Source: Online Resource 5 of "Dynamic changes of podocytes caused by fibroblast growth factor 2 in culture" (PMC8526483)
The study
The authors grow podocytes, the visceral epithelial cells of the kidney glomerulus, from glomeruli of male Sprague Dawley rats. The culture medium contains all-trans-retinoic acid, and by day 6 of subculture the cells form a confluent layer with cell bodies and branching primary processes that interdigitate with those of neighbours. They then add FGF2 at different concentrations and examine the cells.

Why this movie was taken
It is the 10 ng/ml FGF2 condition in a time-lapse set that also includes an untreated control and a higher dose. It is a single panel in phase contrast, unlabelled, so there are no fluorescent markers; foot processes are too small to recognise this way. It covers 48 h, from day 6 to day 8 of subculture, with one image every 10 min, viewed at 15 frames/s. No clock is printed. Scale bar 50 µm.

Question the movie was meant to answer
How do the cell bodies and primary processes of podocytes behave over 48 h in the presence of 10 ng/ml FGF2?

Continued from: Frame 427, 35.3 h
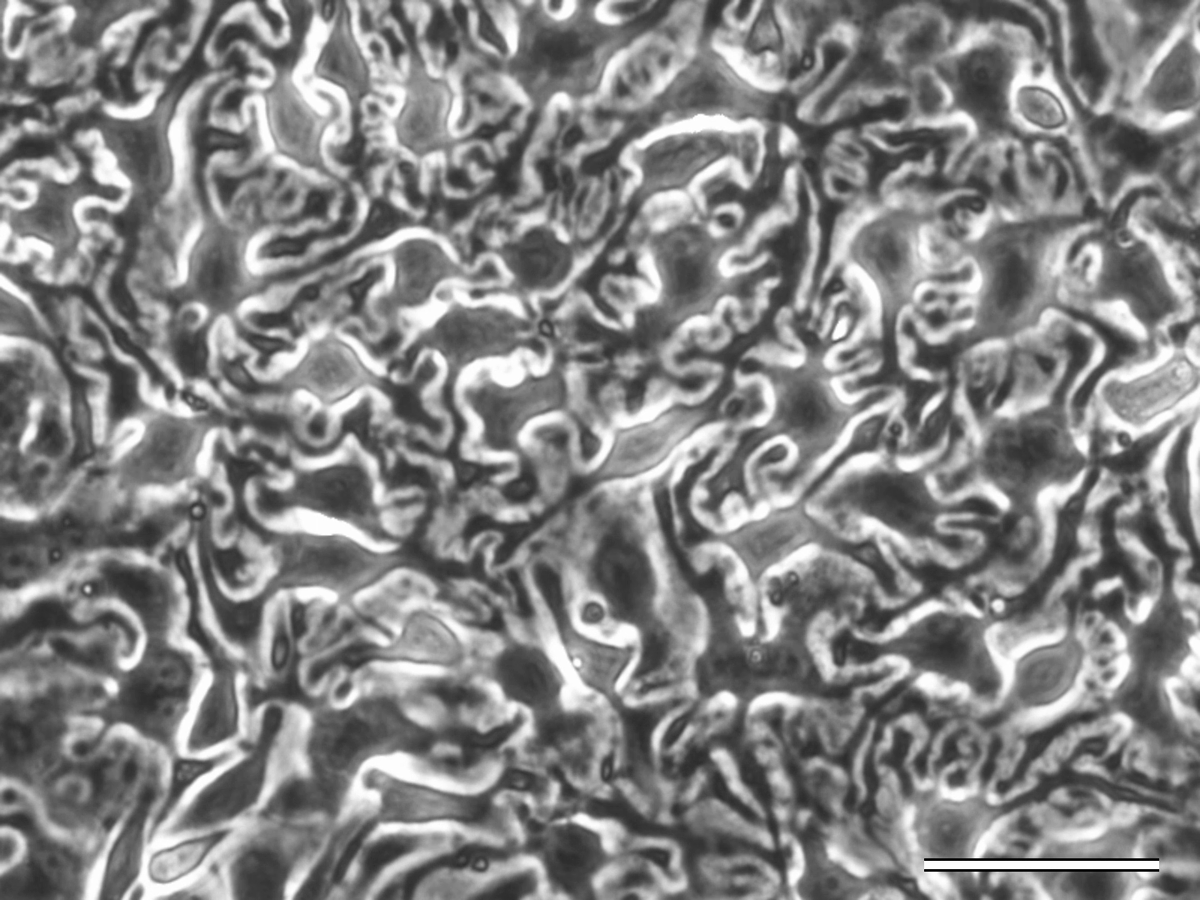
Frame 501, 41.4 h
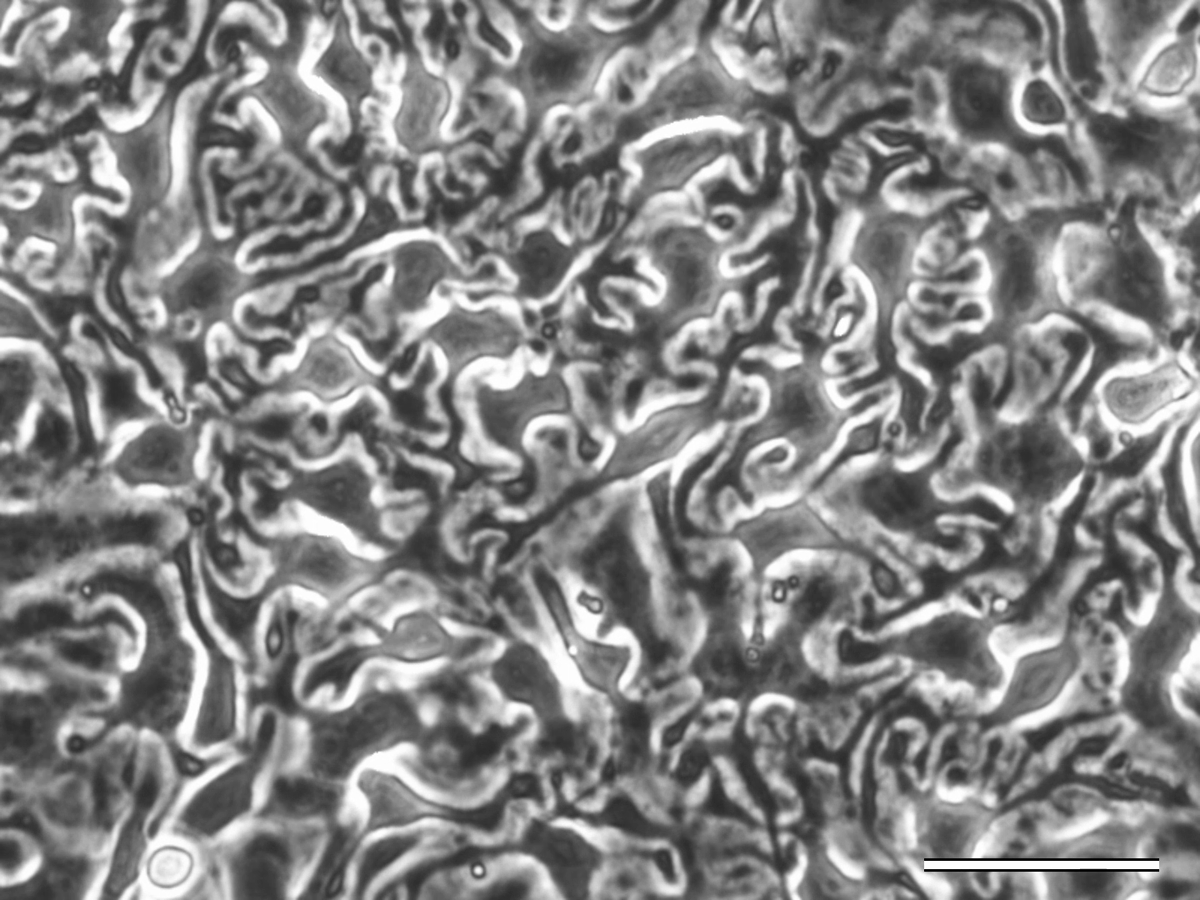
The podocytes still hold their neighbours at 41.4 h, and they both build and dismantle interdigitations while several bodies change tension. Between the two dark cells right of centre, a comb becomes taller and more regular, and blurred folds at the upper left resolve into a labyrinth of narrow ridges by about 38 h. Actin-driven protrusion balanced by adhesion to the partner cell probably shapes these borders. The comb beside the star-shaped cell has meanwhile almost gone, leaving one long finger, one loop and a smooth edge. Toward the right edge, the slim hook dissolves into a broad pale patch from about 38 h, probably as the process retracts or flattens.

The ringed knob below the central cell breaks into a cluster of smaller bodies near 38 h, as expected of a process tip that pinched off and is breaking down.

The lower-left cell draws in its tail and rounds into a sphere at its new site by about 38 h, still undivided hours later. That argues against mitosis; it has finished relocating, but whether it is resting, loosely attached or dying is unclear. The right-edge and upper-right corner cells also contract, with stronger halos.

Others relax: the lower-right oval draws out pointed ends, and the star-shaped cell darkens. The long-rounded upper-right cell becomes angular, suggesting it is alive and attached.

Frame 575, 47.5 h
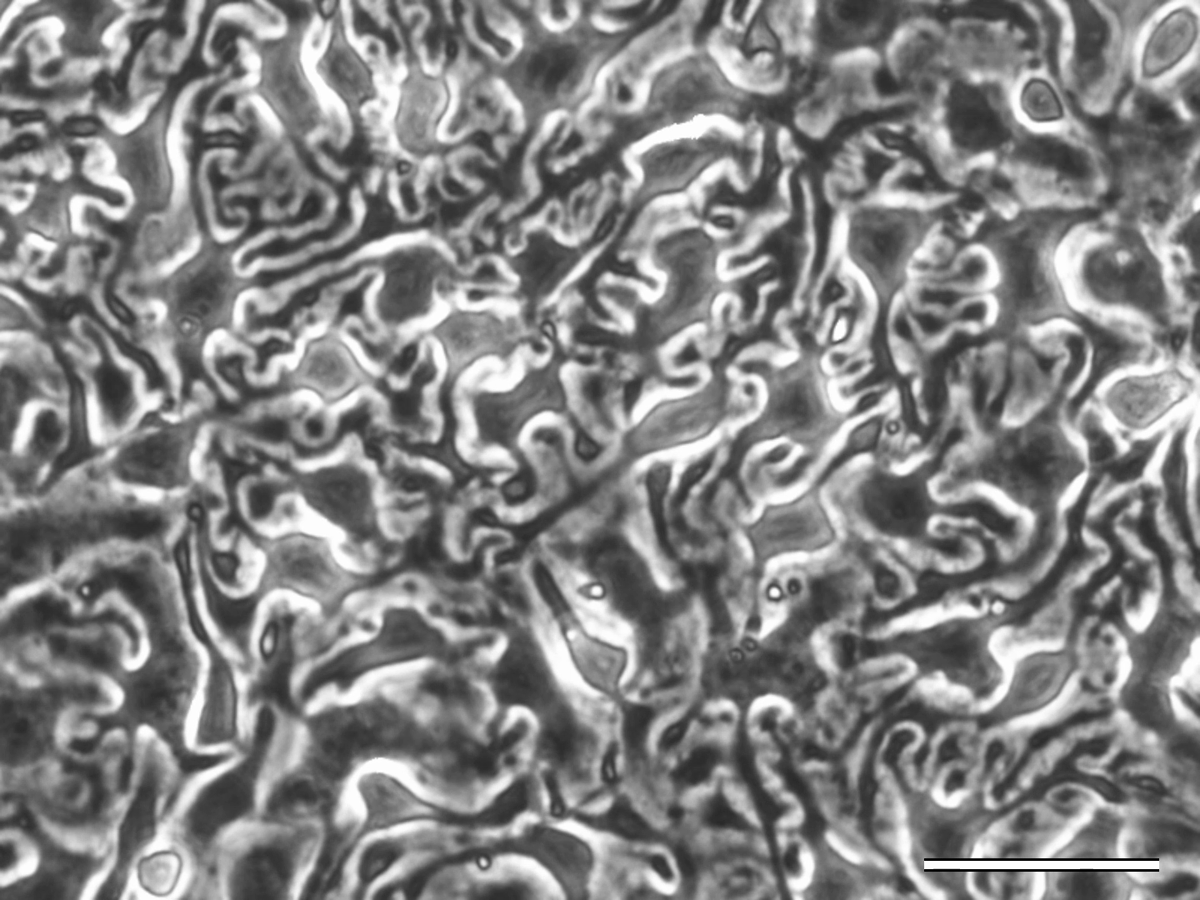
The podocytes end the 48 h still anchored and interdigitated, with contraction and spreading continuing cell by cell. The lower-left sphere becomes angular from about 44 h and polygonal by 47.5 h, so it is probably re-adhering at its new site; this weakens my suggestion that it might be dying. The pale wedge below and left of the central cell also relaxes, darkening and stretching into a broad spindle by about 44 h. Meanwhile, the star-shaped cell shortens its arms and contracts modestly into a crisp quadrilateral, and the upper-right corner cell smooths into an oval. Toward the right edge, the dark cell beside the former loop rounds its body behind a broad, bright crescent that replaces the pale patch by about 45 h, so a folded border there has become one smooth arc.

Processes keep remodelling. The central cell's lower-left process becomes a straighter, more continuous strand, perhaps under tension, while the comb between the two dark cells right of centre loses some regularity as its folds become fewer and broader.

Over 48 h in 10 ng/ml FGF2, local remodelling has gone on without visible dispersal or clear division, but the borders have grown simpler. The untreated control keeps its fine, branched folds over the same time, and the layer in 40 ng/ml loses most of them, so a mild FGF2 effect on interdigitation is plausible, though each dose is a single field.

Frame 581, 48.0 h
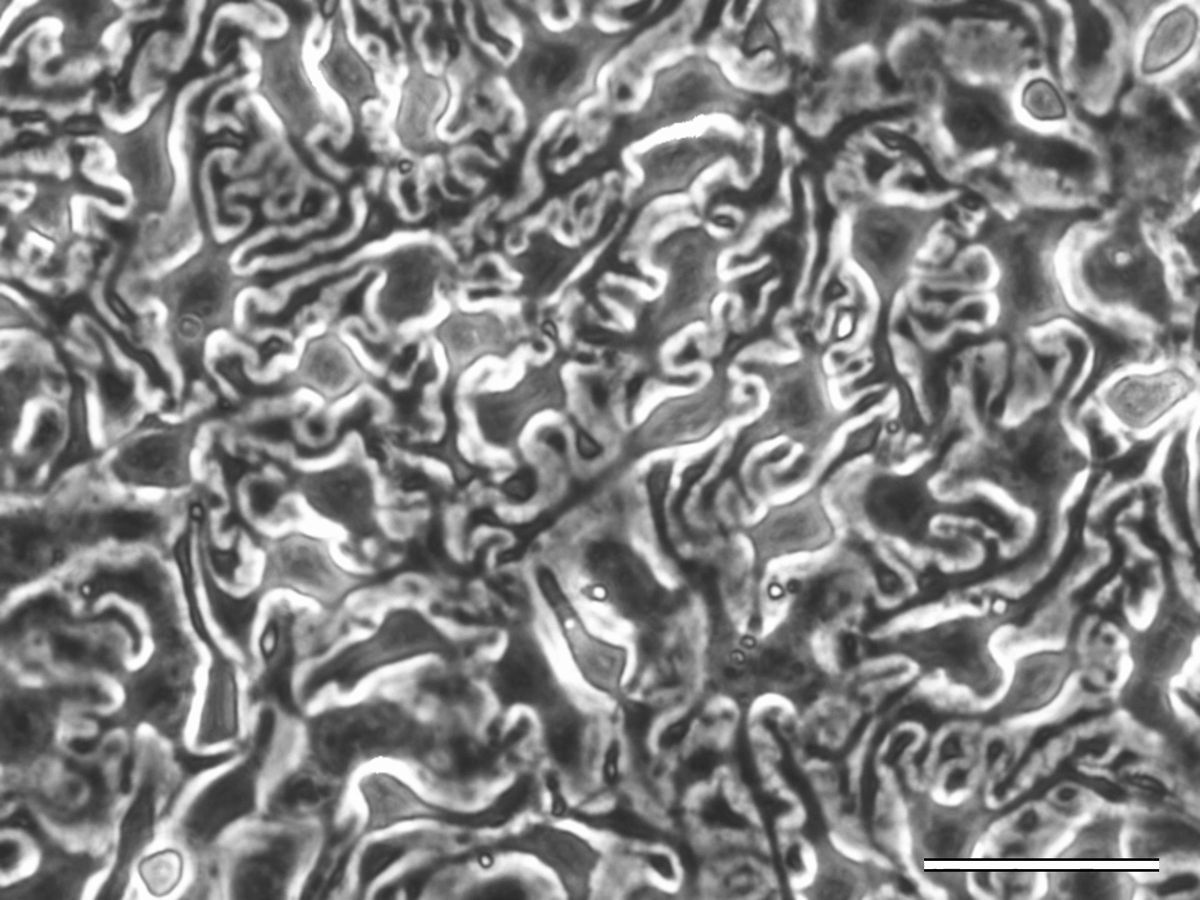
The podocytes show no clear reorganisation in this last half hour. Cell bodies keep their neighbours, and the comb of interdigitating processes between the two dark cells right of centre keeps its fold pattern. The star-shaped cell remains a contracted quadrilateral, the right-edge cell is still thick and angular, and the lower-left cell stays polygonal without visibly spreading further, so its re-adhesion remains probable rather than complete.

This quiet interval fits the slow remodelling seen earlier: contraction, relaxation and the redrawing of borders became obvious over hours. Adhesions and the microtubule and intermediate-filament cores of the primary processes probably hold the architecture steady over minutes, while actin and membrane turnover, unresolved here, continues. The layer therefore ends 48 h in 10 ng/ml FGF2 intact and interdigitated, with individual cells caught at different stages of contraction or spreading. Its borders change no faster than those of the untreated control, so the difference from the control lies in the simpler folds the layer ends with, not in a quicker pace.

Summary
These podocytes formed a confluent epithelium in which broad bodies and primary processes adhered and folded into one another. Probably, microtubules and intermediate filaments, known to occupy primary processes (PMC4598083), preserved the main processes while actomyosin and adhesion turnover reshaped bodies and borders. During 48 h in FGF2, most cells kept their neighbours, and no clear division or sheet migration appeared.

Single cells changed tension out of step. The star-shaped cell was compact at 10.9 h, spreading by 20.9 h, compact at 25.3 h, relaxed by 35–41 h and modestly compact again at 47.5 h. The right-edge cell rounded by 15.7 h, then elongated by 25.3 h. Some borders were built, as in the upper-left labyrinth by 38 h, but more were simplified: the comb beside the star-shaped cell fell from about seven folds to about three by 30.5 h and was almost gone by 41.4 h. The net drift over 48 h was toward fewer, broader folds and more compact, sharply outlined bodies.

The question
In 10 ng/ml FGF2, cell bodies repeatedly contract and respread, and a few shift along their own processes; primary processes bend, narrow, straighten, retract or persist, while the layer stays interdigitated. Compared with the companion movies, the change looks mild and graded with dose. Total length of fine process borders fell about 6% here, stayed near its starting value in the untreated control and fell about 22% at 40 ng/ml, where most interdigitation was lost. Borders did not change faster than in the control; only the higher dose clearly quickened them.

This supports a weak FGF2 effect on interdigitation but does not prove it: each dose is one field, and an abrupt contrast change near 26.3 h adds to the 6%. The comb's loss of folds began before that step and continued after it, so not all the coarsening is optical. Foot processes cannot be judged.

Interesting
1. The central cell's body shifts toward the upper right, roughly 15 µm by 41.4 h, while its lower-left process becomes a longer strand. The body may translocate within an anchored arbor, with little whole-cell migration. Confidence is moderate. Sparse membrane and nuclear labels would test this; myosin or microtubule inhibitors could identify the driver.

2. The star-shaped cell contracts three times at irregular intervals over many hours, the first time most strongly, as if contractility and adhesion feed back on each other. The first cycle is clear, the last is small, and the mechanism is a guess. Live myosin and paxillin reporters, traction-force imaging and ROCK inhibition would test it, with cycle rates compared across FGF2 doses.

3. The lower-left tethered cell moves along its own process. It becomes a dumb-bell at 26–29 h, passes its bulk to the far end by about 35 h, then rounds and turns polygonal there, about 30 µm from its start and without clear division. Confidence in the transfer is high; that the nucleus went with it is unproven, and its identity is uncertain. A nuclear label with live–dead dye, then WT1 staining of the same cell, would settle this.

